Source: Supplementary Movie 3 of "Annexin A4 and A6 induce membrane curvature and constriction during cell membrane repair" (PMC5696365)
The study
The authors injure the plasma membrane of cultured human cancer cells with a laser, detergent, hypo-osmotic stress or heat, and test what the Ca2+- and phospholipid-binding proteins annexin A4 (ANXA4) and annexin A6 (ANXA6) do afterwards. They also study both proteins on artificial membranes.

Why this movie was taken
It belongs to the experiments imaging both annexins together in MCF7 human breast carcinoma cells given a large laser injury. ANXA4-RFP is red and ANXA6-GFP is green; overlap looks yellow to orange. It is a single-panel 3D rendering from spinning disk confocal imaging, viewed at an angle over a grid (1 unit = 12.3 µm), with an axis marker at lower left. The injury method is a 355 nm pulsed laser aimed at a circular region about 2 µm across; the paper gives wound diameters of 1-3 µm. A yellow asterisk appears in the first frame; the text does not define it, but it probably marks the injury site. The printed clock runs from 0 to about 4 min 59 s.

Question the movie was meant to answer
After a large laser wound, where and when do ANXA4 and ANXA6 go, and what happens to the wound and the surrounding part of the cell?

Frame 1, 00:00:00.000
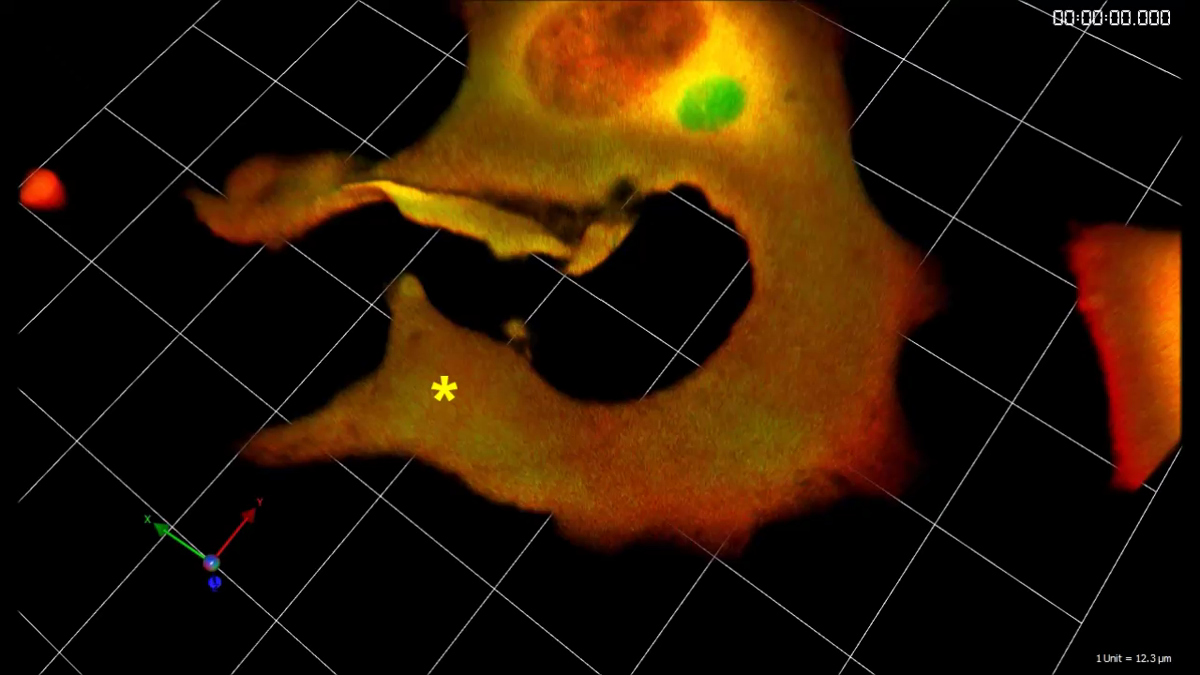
This MCF7 cell is at rest, with both annexins still mostly dissolved in its cytoplasm. A large cell body holds the nucleus, and a thin arm of lamella curves away from it around a cell-free gap. The asterisk, probably marking the target, sits on that thin arm, far from the nucleus.

The plasma membrane normally separates nanomolar cytosolic Ca2+ from millimolar Ca2+ outside and keeps acidic lipids such as phosphatidylserine on its inner face. A hole lets Ca2+ rush in, and in other work this makes annexins bind those lipids within seconds. The experiment asks how ANXA4 and ANXA6 then distribute around a 1-3 µm wound, and whether they help to bend or draw together its free edges.

For now the two signals overlap diffusely across the lamella, with no ring or patch at the asterisk, as expected when Ca2+ is low. They are brightest around the nucleus, where the cell is thick, and along a flap bordering the gap, which is probably folded or raised lamella. The nucleus contains relatively more ANXA4 than ANXA6. One compact oval body beside it is rich in ANXA6; its identity is unclear. The arm's outer margin is smooth to gently ruffled and still spread, giving a baseline for any later retraction or folding.

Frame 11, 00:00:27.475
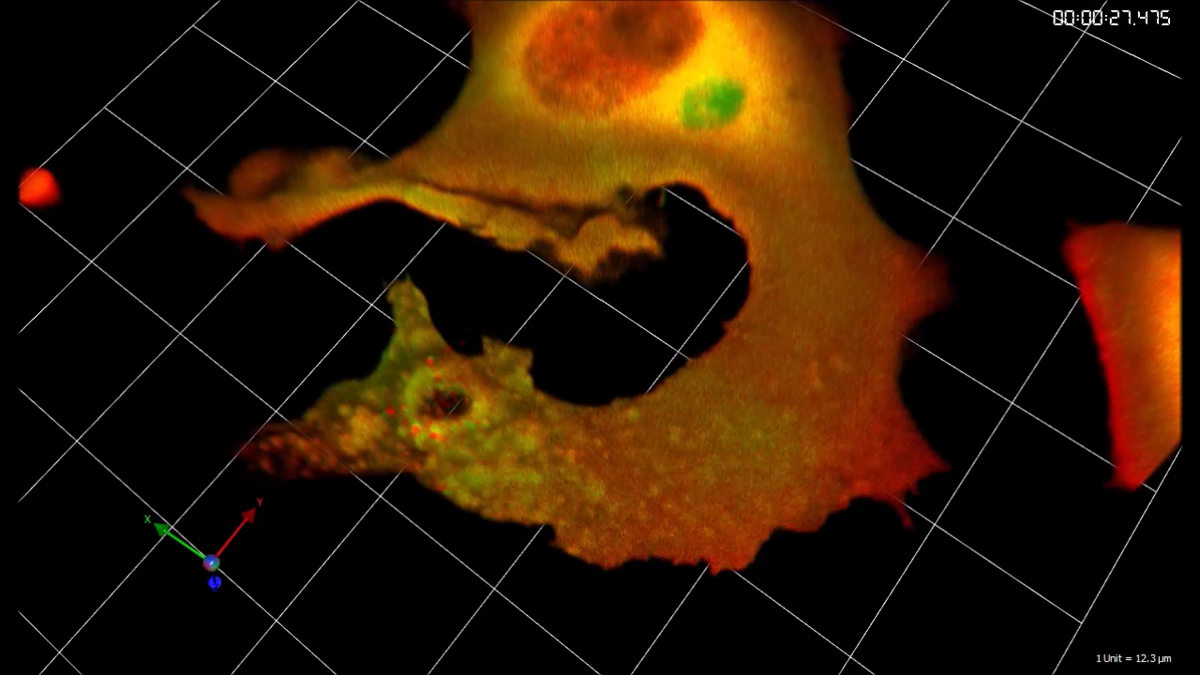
The laser has opened the thin arm, and both annexins are leaving the cytosol for membranes around the wound, as expected if Ca2+ is flooding in. The injury falls in the unrecorded stretch between about 3 and 24 seconds, so which annexin moved first cannot be read. The dark hole appears under the asterisk, confirming it as the target. It spans roughly 4-5 µm by 3 µm, wider than the laser spot, though part may be annexin-depleted membrane rather than a true opening.

An ANXA6-rich collar surrounds the hole, while ANXA4 forms bright puncta beside it, perhaps vesicles or membrane fragments. Beyond, the once-uniform arm is mottled with shared patches, fading toward the cell body. By 27 seconds this speckling reaches farther along the arm, fitting a spreading Ca2+ signal, though Ca2+ itself is not imaged.

The distal tip keeps its overall annexin signal, but this clumps into bright spots separated by dark gaps, so the tip looks vacuolated. The margins have become jagged, so membrane well beyond the hole is remodelling. The wound is still open.

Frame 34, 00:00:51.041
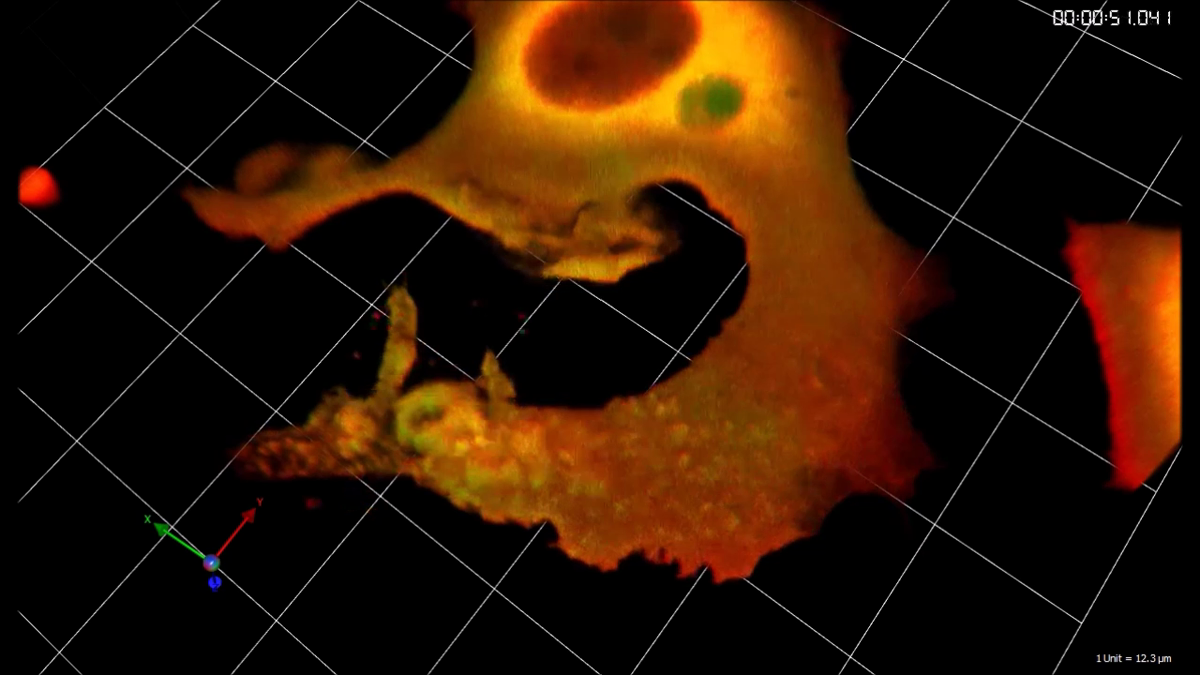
The damaged arm is now drawing inward around the wound. As its ANXA6-rich collar thickens and closes in, the hole narrows from roughly 4-5 µm by 3 µm to a slit of about 2.5 by 1 µm. Dim annexin signal covers most of the centre, but without a dye-entry test this does not prove a seal. Annexins on the free edges probably help, since ANXA4 bends and ANXA6 constricts free edges in model membranes [PMC7226303]; Ca2+-triggered actomyosin contraction could also pull.

The lamella beside the hole withdraws mostly between about 34 and 48 seconds, leaving two narrow spikes, probably points still anchored to the substrate. Tissue next to the collar becomes thicker and folded, rich in both annexins. ANXA4-rich puncta appear outside the cell, supporting shed vesicles or fragments.

The response also reaches far from the wound. Nuclear ANXA4 falls by about 40% and the nuclear border sharpens, perhaps as ANXA4 binds the nuclear envelope when Ca2+ rises. The oval body beside the nucleus loses a similar share of its ANXA6 over the same seconds, too fast for bleaching, since a neighbouring cell hardly fades. The flap across the gap refolds and its edge brightens.

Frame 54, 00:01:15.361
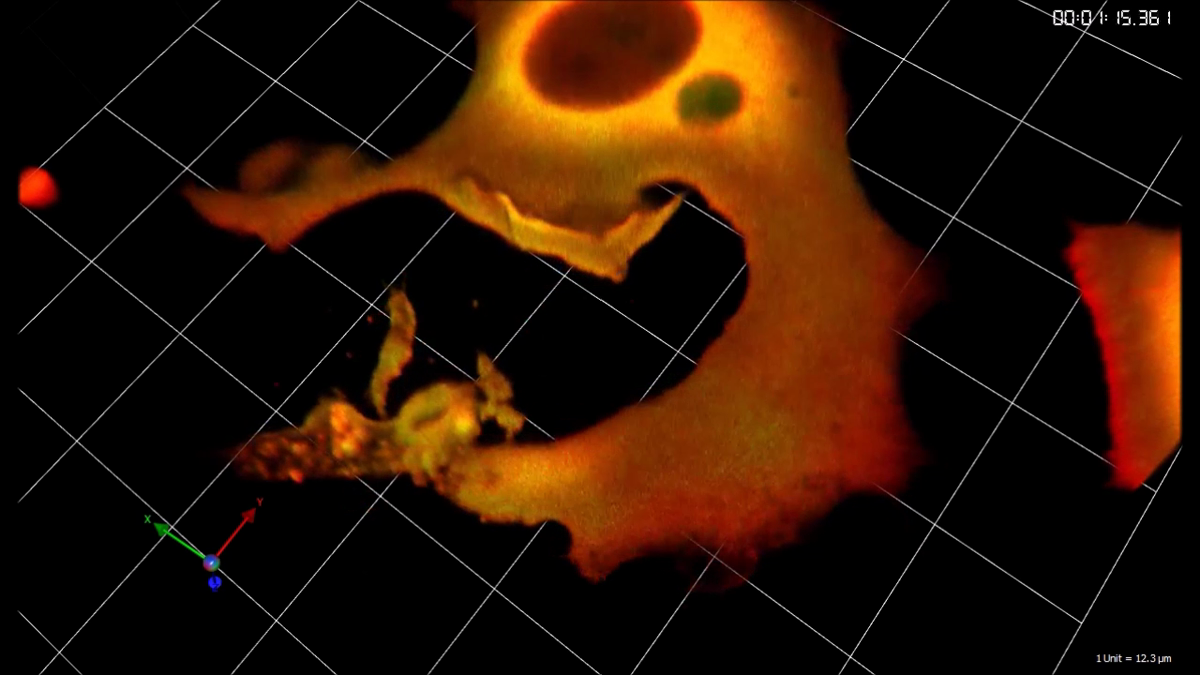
The surviving arm now appears to be recovering from its Ca2+ load while the injured end does not. Between about 55 and 72 seconds the speckles fade and both annexins become smooth and diffuse again through the arm, as expected if Ca2+ falls and they release from membrane. That suggests influx into the main cell has been curbed, by a seal or by cutting off the damaged part, with Ca2+ pumps clearing the rest.

The collar, spikes and vacuolated tip stay bright and clumped, so Ca2+ probably remains high there. The hole stays a narrow slit, and its narrowing stops by about 1:08. Just behind it, coarse patches merge by about 62 seconds into a thick, bright band, which then smooths as the arm narrows and pulls away from the shorter spike. The working seal may therefore lie at this neck.

The outer margin retracts, leaving a faint ANXA4-rich fringe, and the flap straightens into a sharp-edged fold. Nuclear ANXA4 and the oval body's ANXA6 keep falling, so the nuclear region lags behind the arm's recovery.

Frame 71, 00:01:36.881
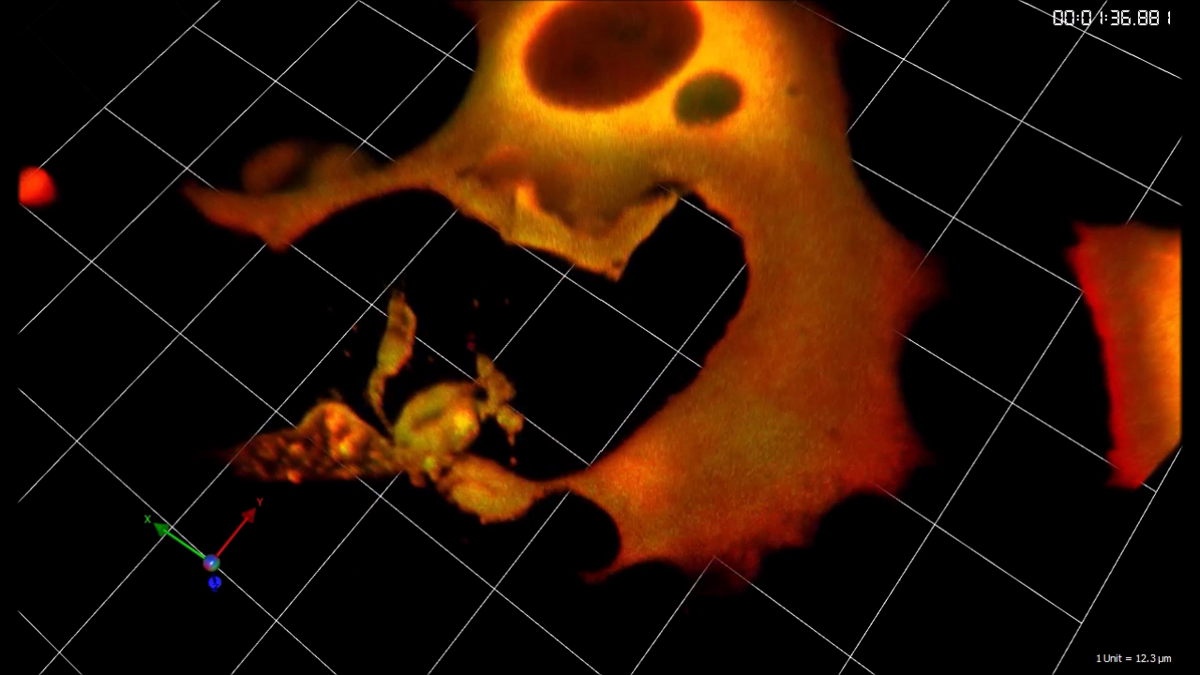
The cell now appears to be cutting off its wounded end rather than healing it in place. The arm pinches about 12 µm from the hole's centre, on the cell-body side: its outer margin caves in until about 1:22, a waist forms by 1:26, and by 1:37 only a thread about 1 µm wide joins the two parts. This supports the earlier idea that the seal lies at this neck, though the parts are not yet separated.

No bright annexin ring marks the waist, so annexins may act in the membranes collapsing on either side, while actomyosin tension probably draws the arm back. An ANXA4-leaning glow builds on the cell side, peaks around 1:26-1:30 and then softens; it could be local binding or simply cytoplasm piling up as the arm thickens.

The main arm stays smooth and unspeckled, consistent with low Ca2+, while the cut-off stump contracts into a creased lobe and the collar rounds up, its slit partly filled. Across the gap, the flap broadens and relaxes.

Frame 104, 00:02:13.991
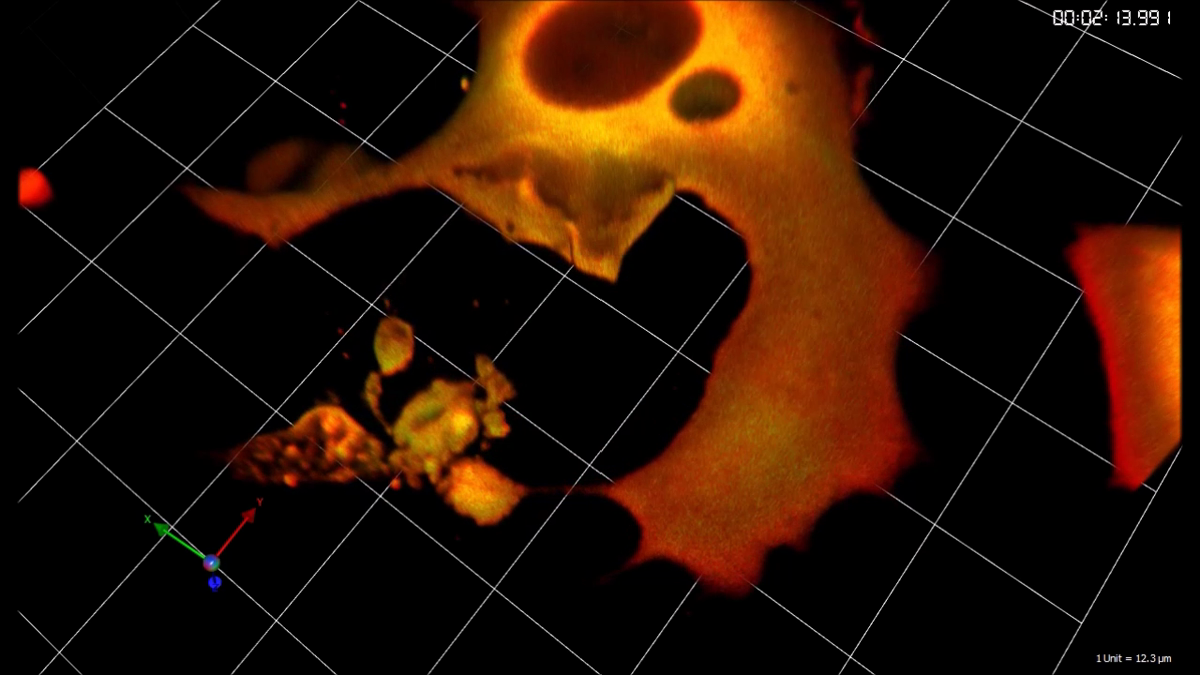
The cell has nearly severed its wounded end, and the slow final phase is consistent with tension drawing out a membrane tether. The main arm keeps retracting, stretching the thread from about 3-4 to 7 µm while it thins and dims. It is still faintly continuous at 2:14, so final scission is not shown, and it carries no bright annexin ring.

The stump rounds up and brightens as it shrinks, its total signal nearly constant, so compaction explains this better than new recruitment. The longer spike beads into a ball, fitting loss of adhesion and cortical support. The collar barely changes and keeps its central slit, so closure there has stalled.

The main arm stays smooth and its glow near the neck fades while both annexins build up between nucleus and flap, arguing for cytoplasm redistributing rather than lasting binding. On the cell body's outer margin, an ANXA4-rich fold rises from about 1:57, probably an actin-driven ruffle, so the living cortex is protruding again. Nuclear ANXA4 remains low. Puncta drift past the wound between about 1:47 and 1:57; their split annexin signals probably reflect movement between exposures.

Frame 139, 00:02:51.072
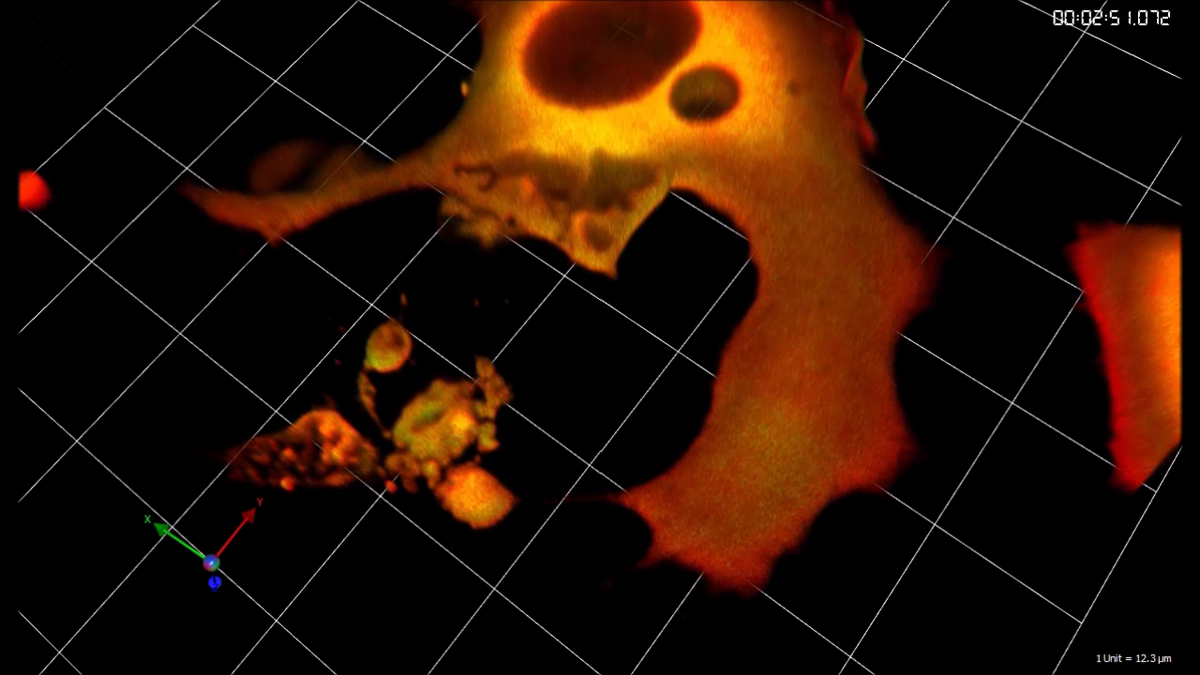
The wounded end now appears to be physically cut off. The annexin thread is lost first beside the stump, from about 2:24, and is patchy by 2:31; by 2:51 only a faint filament trails from the arm. The stump's tapered end has also rounded off, as expected if a stretched membrane tether has snapped and each side resealed, although a tether too thin to detect cannot be excluded. No annexin flare or renewed speckling appears at the arm's tip, so any break let in little Ca2+.

The living part is active on two sides. The ANXA4-rich fold on the cell body's outer margin brightens by 2:31 and spreads into a curved sheet by 2:51. From about 2:37 the flap also pushes a ragged, frilly sheet into the gap. Both are probably actin-driven ruffles. A rounded, annexin-poor area develops near the flap's point, perhaps a fold or a fluid-filled pocket. Whether the injury triggered this is unclear.

The severed pieces behave more passively. The bead on the longer spike becomes a hollow-looking sphere but widens only slightly, to about 3.7 µm, so rounding of collapsed membrane may matter as much as water entry. The collar keeps its slit.

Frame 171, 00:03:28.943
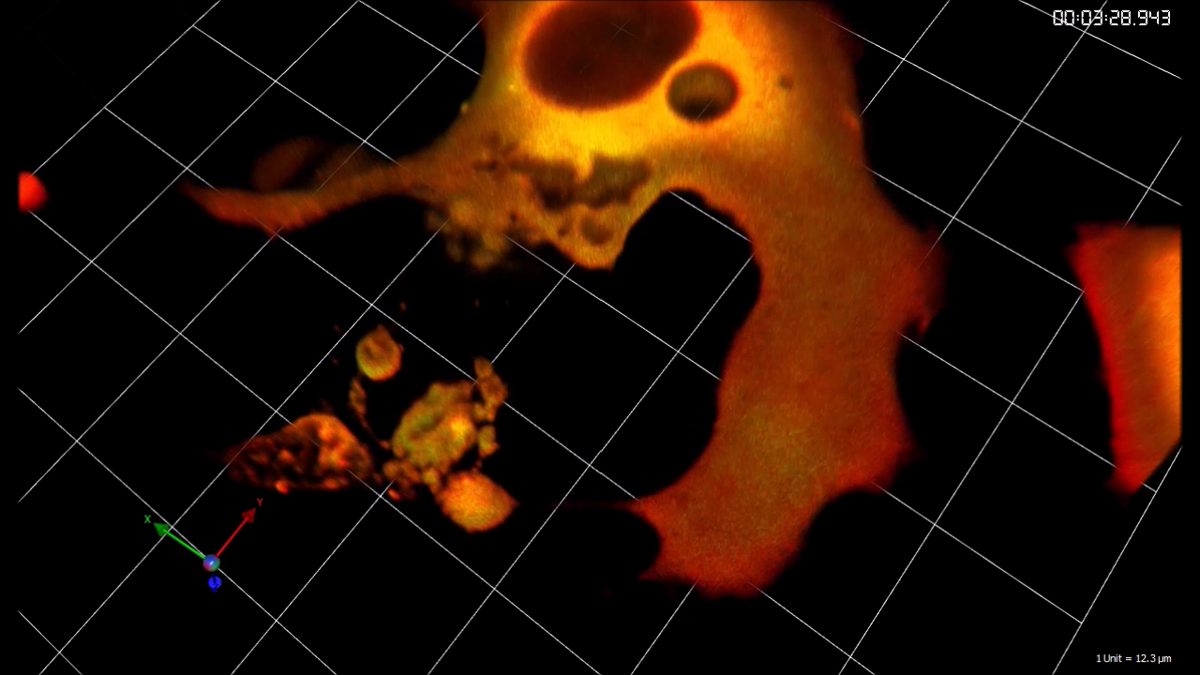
The cell has settled into a stable state after cutting off its wounded end: the living arm holds its shape apart from about 1 µm of slow retraction and keeps its cytosolic annexin pattern, while the severed pieces change little. Both annexins stay smooth in the arm, with no flare or speckling at its tip, so any break at the neck has probably remained sealed. A faint, patchy filament still trails from the arm without visibly recoiling. It may be a retraction fibre stuck to the substrate, so a very thin connection still cannot be excluded.

The collar keeps its slit, and both annexins stay bound to the collapsed membranes, consistent with lasting Ca2+ exposure. The hollow sphere barely changes size, which weakens the idea of continuing osmotic expansion.

The living edge remains active. The ANXA4-rich fold beside the cell body sweeps back over it by about 3:15 and flattens by 3:29, as ruffles do when they fail to attach. The arm's outer margin pushes out an ANXA4-leaning fringe by about 3:04, which narrows by 3:29. The flap's point blunts as its frilly edge becomes rounded, blurred lobes, probably ruffles lifting off the substrate, although blebs are possible. Nuclear ANXA4 is still low.

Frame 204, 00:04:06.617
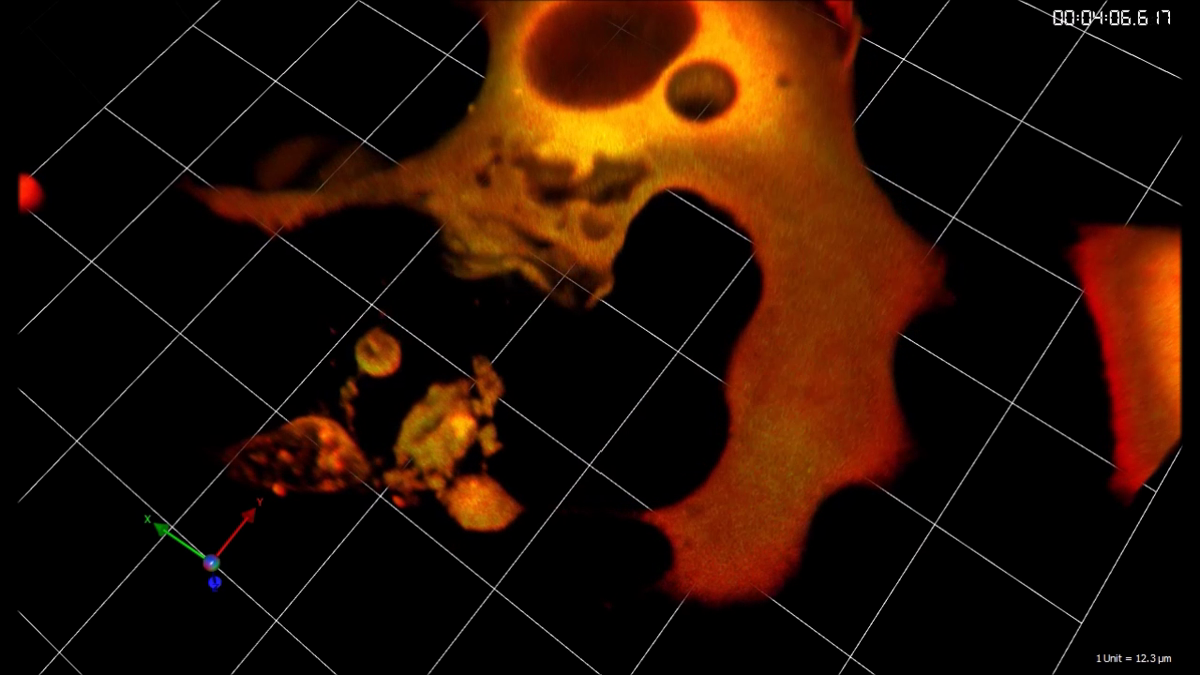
The surviving cell is still remodelling its edge while the severed end only decays slowly, which suggests that its cytoskeleton and energy supply have outlasted the injury. The flap facing the gap advances again: the blurred lobes give way from about 3:46 to overlapping, streaked folds, and by 4:00 a thin sheet with a hooked tip extends from its point. This favours actin-driven ruffling over the blebs considered earlier. Small annexin-poor spots in the flap also become more distinct; they could be macropinosomes or simply gaps between folds.

The arm's tip withdraws slowly by another 1-2 µm and its trailing filament dims, without recoil or an annexin flare, further supporting separation and a sealed end. An ANXA4-leaning projection sharpens on the outer margin by about 3:53, then softens, and a second fold rises beside the cell body where the first one flattened.

The severed remnants are not fully inert: the stalk linking the hollow sphere to the collar breaks into fragments from about 3:46, and the stump slowly shrinks and dims. The collar keeps its slit and membrane-bound annexins. Nuclear ANXA4 remains low although the arm's cytosolic pattern recovered minutes ago.

